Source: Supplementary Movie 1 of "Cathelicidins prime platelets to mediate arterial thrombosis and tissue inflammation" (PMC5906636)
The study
The authors ask what cathelicidins, antimicrobial peptides found in leukocytes (LL-37 in humans, CRAMP in mice), do to platelets, in arterial thrombosis and in tissue inflammation. They use patient samples, isolated platelets and neutrophils, and mouse models.

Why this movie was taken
It follows injected CRAMP in a living artery after injury; a companion movie uses a scrambled control peptide. An anaesthetised wild-type mouse received CRAMP labelled with 5-FAM (green) intravenously shortly before ferric chloride was applied to the outside of the exposed common carotid artery for 4 min. Platelets are labelled in vivo with a non-blocking DyLight649 antibody against GPIb (red); yellow is where red and green overlap in the image. Single merged panel, intravital widefield fluorescence time-lapse. The printed clock runs from 04:00 to 07:20 min; the supplement gives the period as 4 to 7 min after injury. Scale bar 200 µm according to the movie legend (the related figure legend says 500 µm, so the scale is uncertain).

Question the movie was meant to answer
Where do the green peptide signal and the red platelet signal appear in the injured artery, and how do they change over time relative to each other?

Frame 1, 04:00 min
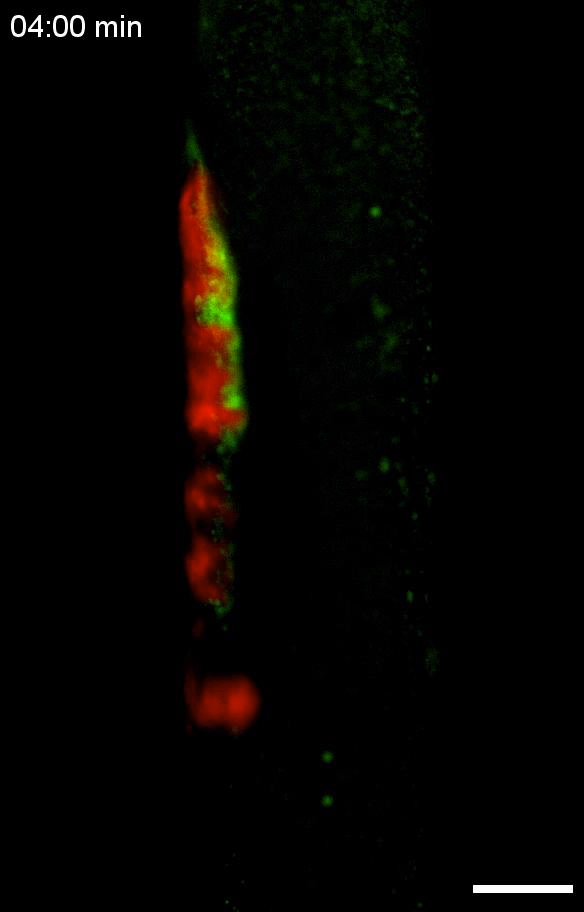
The common carotid is a fast-flowing artery whose intact endothelium normally keeps platelets from sticking. Ferric chloride, diffusing in from outside, is known to damage that lining. Platelets then tether through GPIb to von Willebrand factor, are activated by collagen and other agonists, and bind each other through integrin αIIbβ3. CRAMP is a cationic, amphipathic peptide that leukocytes, neutrophils especially, can release. Here it is injected ready-made, so its signal reports where circulating peptide is captured, not where cells secrete it.

By 04:00 platelets have already built a mural thrombus: GPIb label forms a long deposit along one wall, with separate clumps further along the same side, suggesting several adhesion sites. Most of the lumen lacks stable platelet signal, so the vessel does not look occluded. CRAMP is concentrated on the lumen-facing edge of the largest deposit, in patches that partly overlap platelets, while the isolated far clump carries almost none. This probably reflects peptide binding from blood to exposed, perhaps activated, platelets, though damaged cells, fibrin or other anionic material could also capture it. Weak CRAMP specks near the opposite wall, without detectable platelets, may be peptide on injured endothelium or leukocytes. Widefield projection cannot prove molecular contact. The following minutes test whether CRAMP and platelets accumulate together.

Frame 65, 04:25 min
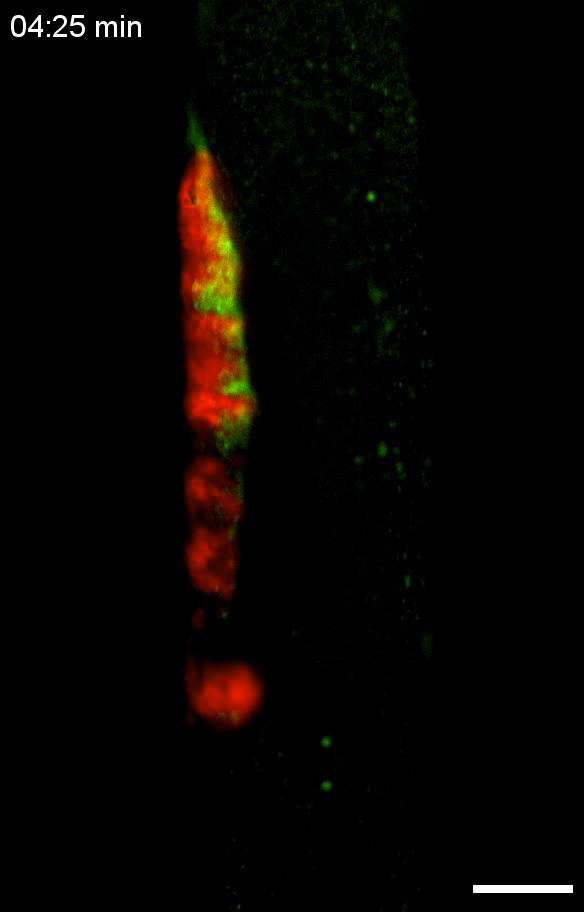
The thrombus grows steadily, apparently by adding platelets to its blood-facing surface. GPIb label rises by roughly a third over the main deposit and more over the smaller clumps: the main deposit broadens slightly into the lumen, the middle clumps fill out, and the isolated clump becomes rounder. Outward growth fits the usual mechanism, in which adherent platelets release ADP and thromboxane that activate passing cells, but neither agonist is visible here.

CRAMP stays on the lumenal side and, on the main deposit, also rises by about a third, so there peptide and platelets build up together. Part of its rim now overlaps more with platelets. Sharper focus may contribute, because isolated peptide spots also brighten a little. On the lower middle clump the peptide specks instead fade almost completely as platelet signal spreads there, probably because new platelets cover them or the peptide is lost.

The isolated clump enlarges with only a few CRAMP specks at its edge, so local growth does not require much detectable peptide. Near the opposite wall, CRAMP spots hold their relative positions despite flow, suggesting firm attachment, yet gather no visible platelets. Captured peptide alone is therefore not enough there over 25 s.

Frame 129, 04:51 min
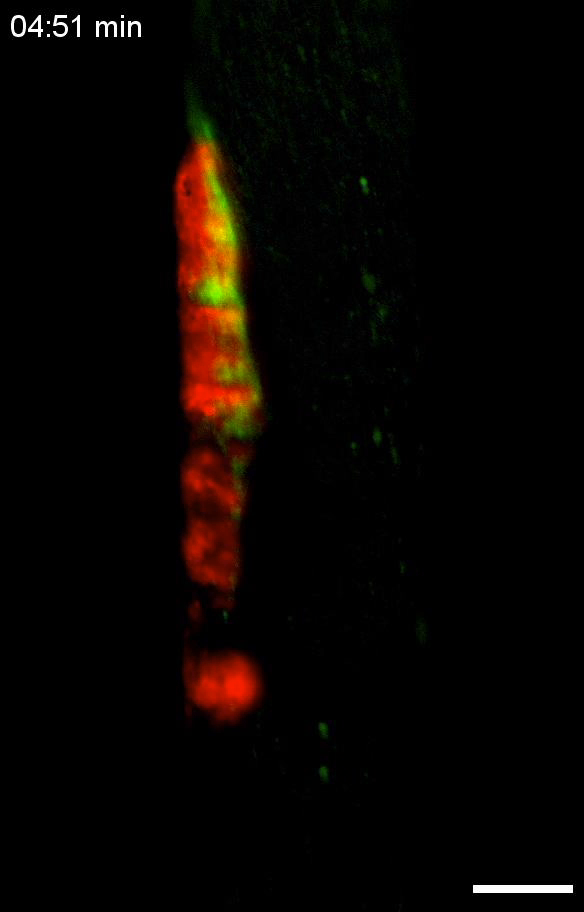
The platelet deposits keep expanding at about the pace of the first 25 s, and captured CRAMP spreads along their blood-facing surface. GPIb signal gains roughly another quarter to a third over the main deposit and about half over the neighbouring clumps, and the lower end of the main deposit bulges further into the lumen. From there CRAMP lengthens into a thin strip over the lumenal edge of the neighbouring platelet clump, becoming clearer over successive seconds. Circulating peptide is probably binding platelets exposed there, although peptide-bearing platelets or fragments could also be joining. The lower middle clump, where specks faded earlier, regains little peptide, so that loss is not yet reversed.

Faint GPIb signal persists between the main deposit and the next clump, where the deposits may be joining. A brighter CRAMP focus in the main deposit's upper half is less certain evidence of new capture, because tissue motion blurs this moment.

The isolated clump stays platelet-rich and CRAMP-poor, and the opposite-wall spots still gather no visible platelets. Their dimming coincides with the blur, so it need not mean peptide loss.

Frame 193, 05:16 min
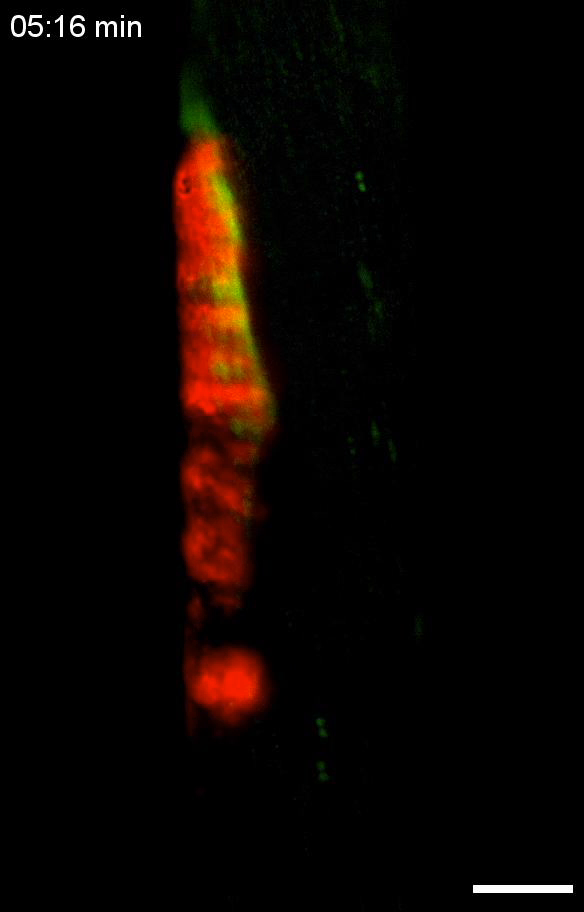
Platelets continue to join without pause, most clearly at the lower shoulder of the main deposit, where they push further into the lumen. Faint GPIb signal now lies outside the CRAMP rim there, and a small platelet bump appears on the blood-facing side of the neighbouring clump. Passing platelets are probably being recruited onto the CRAMP-bearing surface, so peptide captured earlier becomes partly covered. The isolated clump also enlarges slightly, still with little CRAMP.

CRAMP does not rise in step with platelets. The peptide strip along the neighbouring clumps lengthens until about 05:03, reaching the end of the lower clump, then breaks up and fades within ten seconds. Over the shoulder CRAMP falls by about a fifth after 05:00 while platelet signal keeps rising. The focus in the upper half of the main deposit, which I had doubted, stays in place through the steadier moments, so it is a real site of retention, but it dims rather than builds. Platelet coverage, peptide release, slower capture or bleaching could explain this, though the opposite-wall spots hold their brightness, which argues against bleaching alone. The last drop is exaggerated by vessel motion, which also doubles those spots. They were sharp and bright before this, so their earlier dimming was not peptide loss, and they still recruit no visible platelets.

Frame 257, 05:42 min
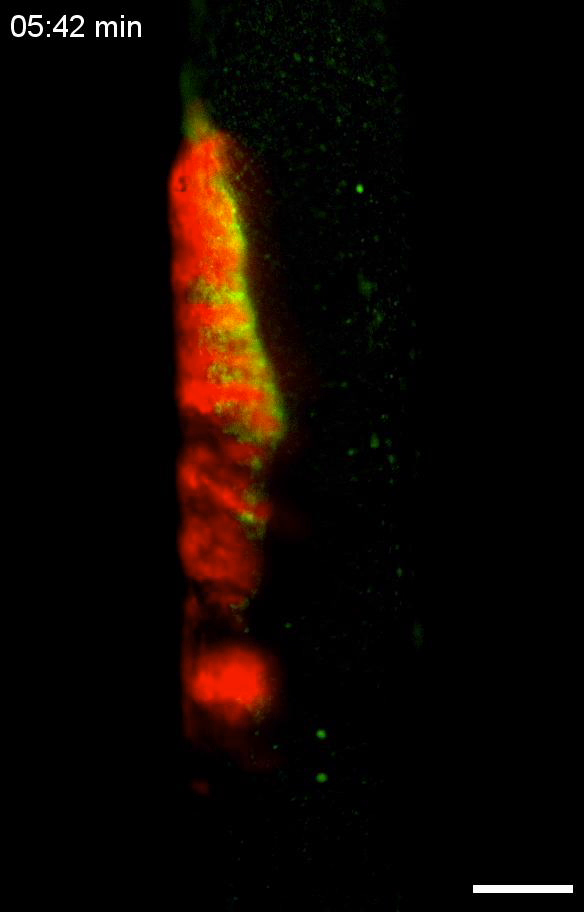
The thrombus is still growing into the lumen, and captured CRAMP now rises and moves outward with it. After staying low until about 05:22, CRAMP gains about a third over the upper half of the main deposit and nearly doubles at its lower shoulder by 05:42. A CRAMP rim follows the advancing blood-facing edge, and overlap with platelets becomes stronger and more continuous behind it. CRAMP also builds on the neighbouring clump's lumenal edge. The opposite-wall spots barely change over the same seconds, so sharper focus cannot explain the gain. The earlier lag was therefore a real pause rather than a lasting fall in available peptide: circulating CRAMP is probably still binding newly added or newly activated platelets, or arriving on them.

Faint GPIb haze extends beyond the rim, beside the neighbouring clump and below the isolated one, where a small separate deposit also brightens. These are probably loosely attached or out-of-focus platelets.

The isolated clump enlarges with only a few peptide specks at its edge. Opposite-wall CRAMP spots stay fixed and still recruit no visible platelets, so the peptide–platelet association remains local.

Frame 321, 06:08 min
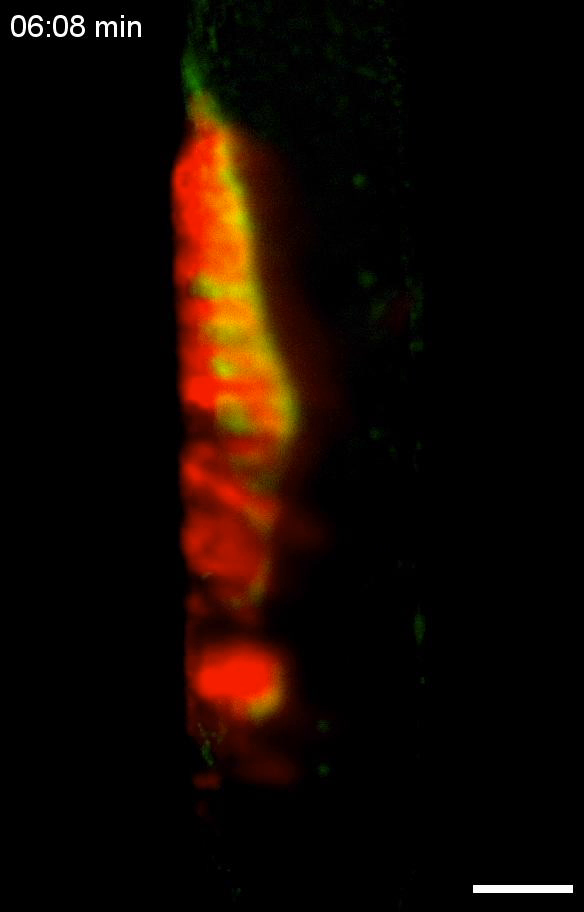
The isolated clump, until now CRAMP-poor, acquires a peptide cap on its lower, blood-facing edge. The cap starts to thicken at about 05:45 and is distinct by 05:55, so my picture of this clump as carrying only specks no longer holds. Platelets accumulated here well before much peptide was detectable, so CRAMP is probably binding an established, activated aggregate, or arriving on newly joining platelets, rather than seeding it. Peptide also appears from about 06:02 as a small streak on the wall below the clump, near the new platelet patches.

On the main deposit, the CRAMP-platelet overlap widens as its lower shoulder advances into the lumen. On the neighbouring clump CRAMP builds until about 05:58 and then weakens. GPIb haze spreads outward, probably from loosely attached or deeper platelets, but a focus shift after 05:59 exaggerates this broadening and softens the rim.

A faint GPIb patch also emerges near the opposite wall between about 05:53 and 05:59, before that shift, beside a cluster of CRAMP specks but not clearly on it. From about 06:04 a separate CRAMP streak appears along the wall next to the patch, even while the older spots blur. This looks like a first small adhesion site there, so "no visible platelets" on that side needs qualifying.

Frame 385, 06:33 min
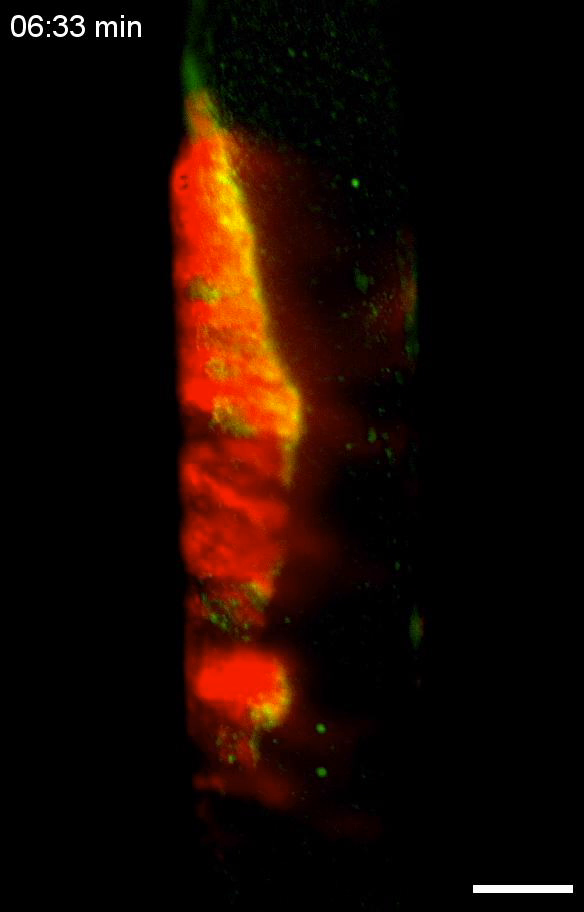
The injury response now involves more of the artery's circumference: platelets and CRAMP build up on the opposite wall, and from here they rise together. The GPIb patch strengthens and reaches the wall itself, while the CRAMP streak along the wall, already sharp at 06:11, lengthens and by 06:33 partly overlaps platelets. This makes a real adhesion site likelier, although the older peptide spots nearby neither grow nor become clear platelet foci.

CRAMP also fills the platelet-sparse gap above the isolated clump as granular patches, densest around 06:29, while GPIb there stays weak. Sharper focus from about 06:10 reveals many specks at once, but the later gain is probably new capture, perhaps on damaged wall, fibrin or small platelet aggregates. The isolated clump's peptide cap nearly doubles in signal and climbs its blood-facing side, and a small tuft of platelets with CRAMP specks and a peptide strand forms beneath it.

Along the main deposit, platelet signal strengthens within a CRAMP band that no longer brightens overall, and the peptide rim extends down from the lower shoulder. On the neighbouring clump's face, platelets brighten as CRAMP thins, probably from coverage. GPIb haze spreads further across the lumen, but most of it still lacks dense platelets, so occlusion is not evident.

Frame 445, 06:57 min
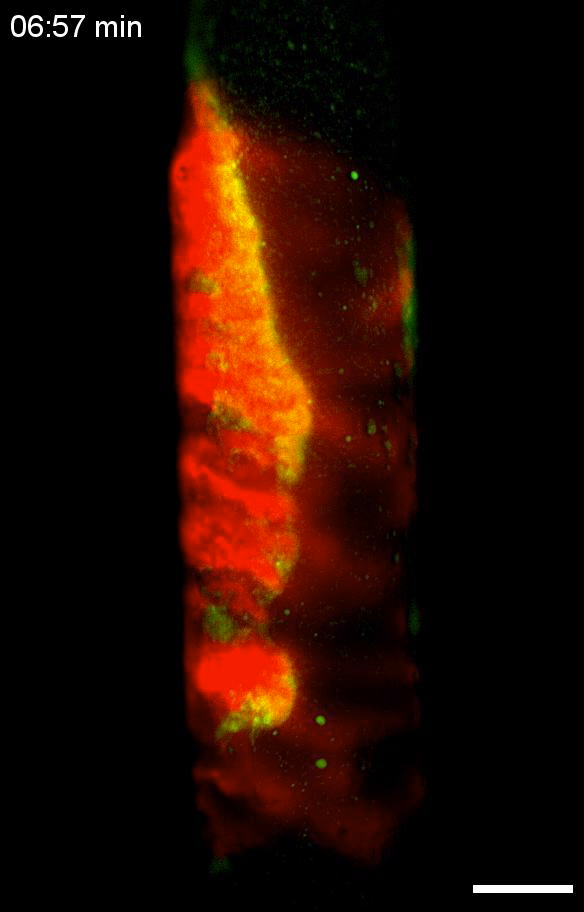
The platelet response is becoming a broad lining of the injured segment as well as a set of thrombi, and one fragment breaks away. At 06:39 the tuft beneath the isolated clump, carrying both platelets and CRAMP, pulls off and is gone within about half a second. Both signals drop together there while fixed peptide spots close by stay sharp, so this is detachment rather than merging or defocus, probably a small embolus torn off by flow. By 06:44 the clump's peptide cap sends out a new CRAMP tail underneath.

GPIb haze strengthens across the vessel, forming a continuous band below the isolated clump by 06:57, yet it stops abruptly at both ends. Freely circulating platelets would not respect such borders, so I now read much of it as an out-of-focus platelet layer on the near or far wall, probably matching the ferric chloride footprint. Dark patches suggest uneven coverage, and occlusion is still not evident.

The main deposit's shoulder extends along the neighbouring clump, with CRAMP and platelets increasingly overlapping from 06:45. CRAMP in the gap above the isolated clump largely clears by 06:42 and returns by 06:57, and it reappears on the neighbouring clump's lower lumenal edge, so retention there is reversible. CRAMP and platelets both strengthen on the opposite wall, largely side by side, supporting shared injury sites without proving direct binding.

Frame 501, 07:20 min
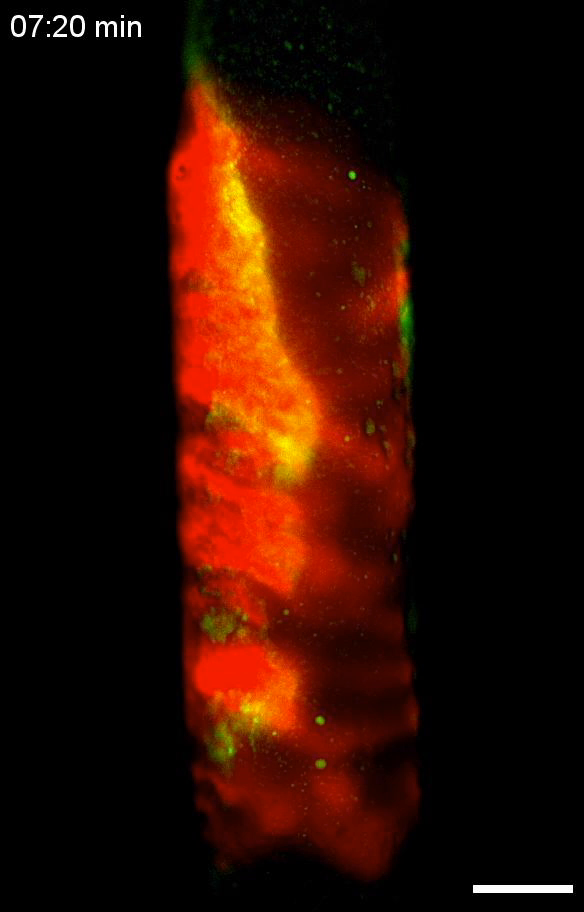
Platelets keep accumulating while CRAMP redistributes over their surfaces. On the neighbouring clump the bright peptide spot at the lower lumenal edge breaks up by 07:05, yet CRAMP does not leave: it remains as a weaker, broader signal over the clump's lumenal half, overlapping brighter platelets, and it rises on the upper part until about 07:12. Newly captured peptide spread among incoming platelets would explain this better than burial alone. The isolated clump's cap likewise becomes more platelet-rich while its CRAMP changes little overall. The CRAMP-rich tuft beneath it stretches by 07:04 and sits further along the wall, largely separated, from about 07:08. It may be pulled by flow, like the fragment lost earlier, but this one stays attached to the wall.

In the gap above that clump, CRAMP roughly doubles to a peak near 07:11 and then falls by more than half by 07:20. Fixed spots keep their sharpness, so this is more likely reversible retention, shedding or coverage than focus. The main deposit's shoulder edges further into the lumen with strong peptide–platelet overlap, its dense part now spanning about three-fifths of the projected vessel width. Platelets also strengthen on the opposite wall beside persistent CRAMP, and in the haze across the injured segment, yet an open lumen seems to remain. CRAMP thus accompanies much of the thrombus growth, but neither signal consistently leads the other.

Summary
Ferric chloride injures the carotid lining, and circulating platelets then adhere to the wall and to each other while the injected CRAMP is captured from blood. By 04:00 a long platelet deposit and smaller clumps already line one wall, with CRAMP mainly on the largest deposit's blood-facing edge. Platelets add on this side without a visible pause: the lower part of the main deposit grows from about a fifth to three-fifths of the projected vessel width by 07:20, and the lower clumps largely join it. CRAMP is less steady. On the main deposit it rises early, pauses or dips around 05:00 to 05:22, climbs until about 06:00, and then levels off in the upper half while the shoulder gains more. The isolated clump grows almost CRAMP-free until a peptide cap thickens from 05:45 and is distinct by 05:55. At 06:39 a small platelet and CRAMP tuft beneath it breaks away abruptly. From about 05:53 platelets appear on the opposite wall. By 07:20 diffuse GPIb signal covers the segment with abrupt ends, probably an out-of-focus wall layer. An open lumen seems to remain, although widefield projection cannot prove it. The vessel is about 0.47 mm wide if the bar is 200 µm and about 1.2 mm if it is 500 µm. Ultrasound gives a mouse carotid diameter near 0.38 mm, about a quarter wider in systole (PMC11272658), so 200 µm is the credible scale.

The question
The movie answers this partly. CRAMP appears mainly on the blood-facing side of growing thrombi (04:00, 04:51), and its overlap with platelets widens as they grow (05:42, 07:20): the share of CRAMP area lying over platelet signal rises from about 55% to 95%, partly because platelet haze spreads under it. Platelets dominate the wall-side bulk and keep rising after CRAMP has levelled off on the upper main deposit. CRAMP also marks platelet-poor spots. Timing differs by site: platelets precede CRAMP at the isolated clump, both rise together in the new opposite-wall deposit from about 06:04, while older CRAMP spots nearby were there first but never grew, and at the main shoulder CRAMP lags and then catches up. Location and trend are therefore fairly clear, but a single order is not. In the companion scrambled-peptide movie, platelet thrombi carry almost no peptide signal, which argues that this is not colour bleed-through or unspecific trapping, though it is a different animal with unknown display scaling. Projected overlap cannot show binding, and this movie cannot show that CRAMP drives growth.

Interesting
First, CRAMP favours the lumenal face, although it was injected before injury. Platelets in the outer layer may bind it, perhaps through GPVI, the receptor suggested for the human peptide LL-37 (PMC10114025), or dense platelets may exclude or hide it deeper down. The pattern is clear but its cause is uncertain. Confocal sections with P-selectin and fibrin labels, and varied injection times, could separate these.

Second, platelet signal extends about 100 µm (on the 200 µm scale) into the CRAMP-bearing strand at the main deposit's upper tip after tissue drift is removed (04:51 to 07:20), and the strand itself extends ahead of it. Captured peptide might favour adhesion there, or both might follow spreading injury. I am fairly sure of the extension and unsure of the cause. Comparing the advance of this tip with scrambled peptide, and platelet depletion, would test it.

Third, CRAMP retention is reversible at some sites and not at others. In the gap above the isolated clump it builds, largely clears and rebuilds (06:29, 06:42, 07:11), while some spots stay fixed for over three minutes with little platelet signal, including two beyond that clump. Leukocytes, damaged endothelium, extracellular DNA or debris could hold the fixed spots, and shedding of small aggregates could clear the others. The patterns are clear but the structures are unknown. Ly6G, endothelial and DNA labels, with DNase or neutrophil depletion, would help.

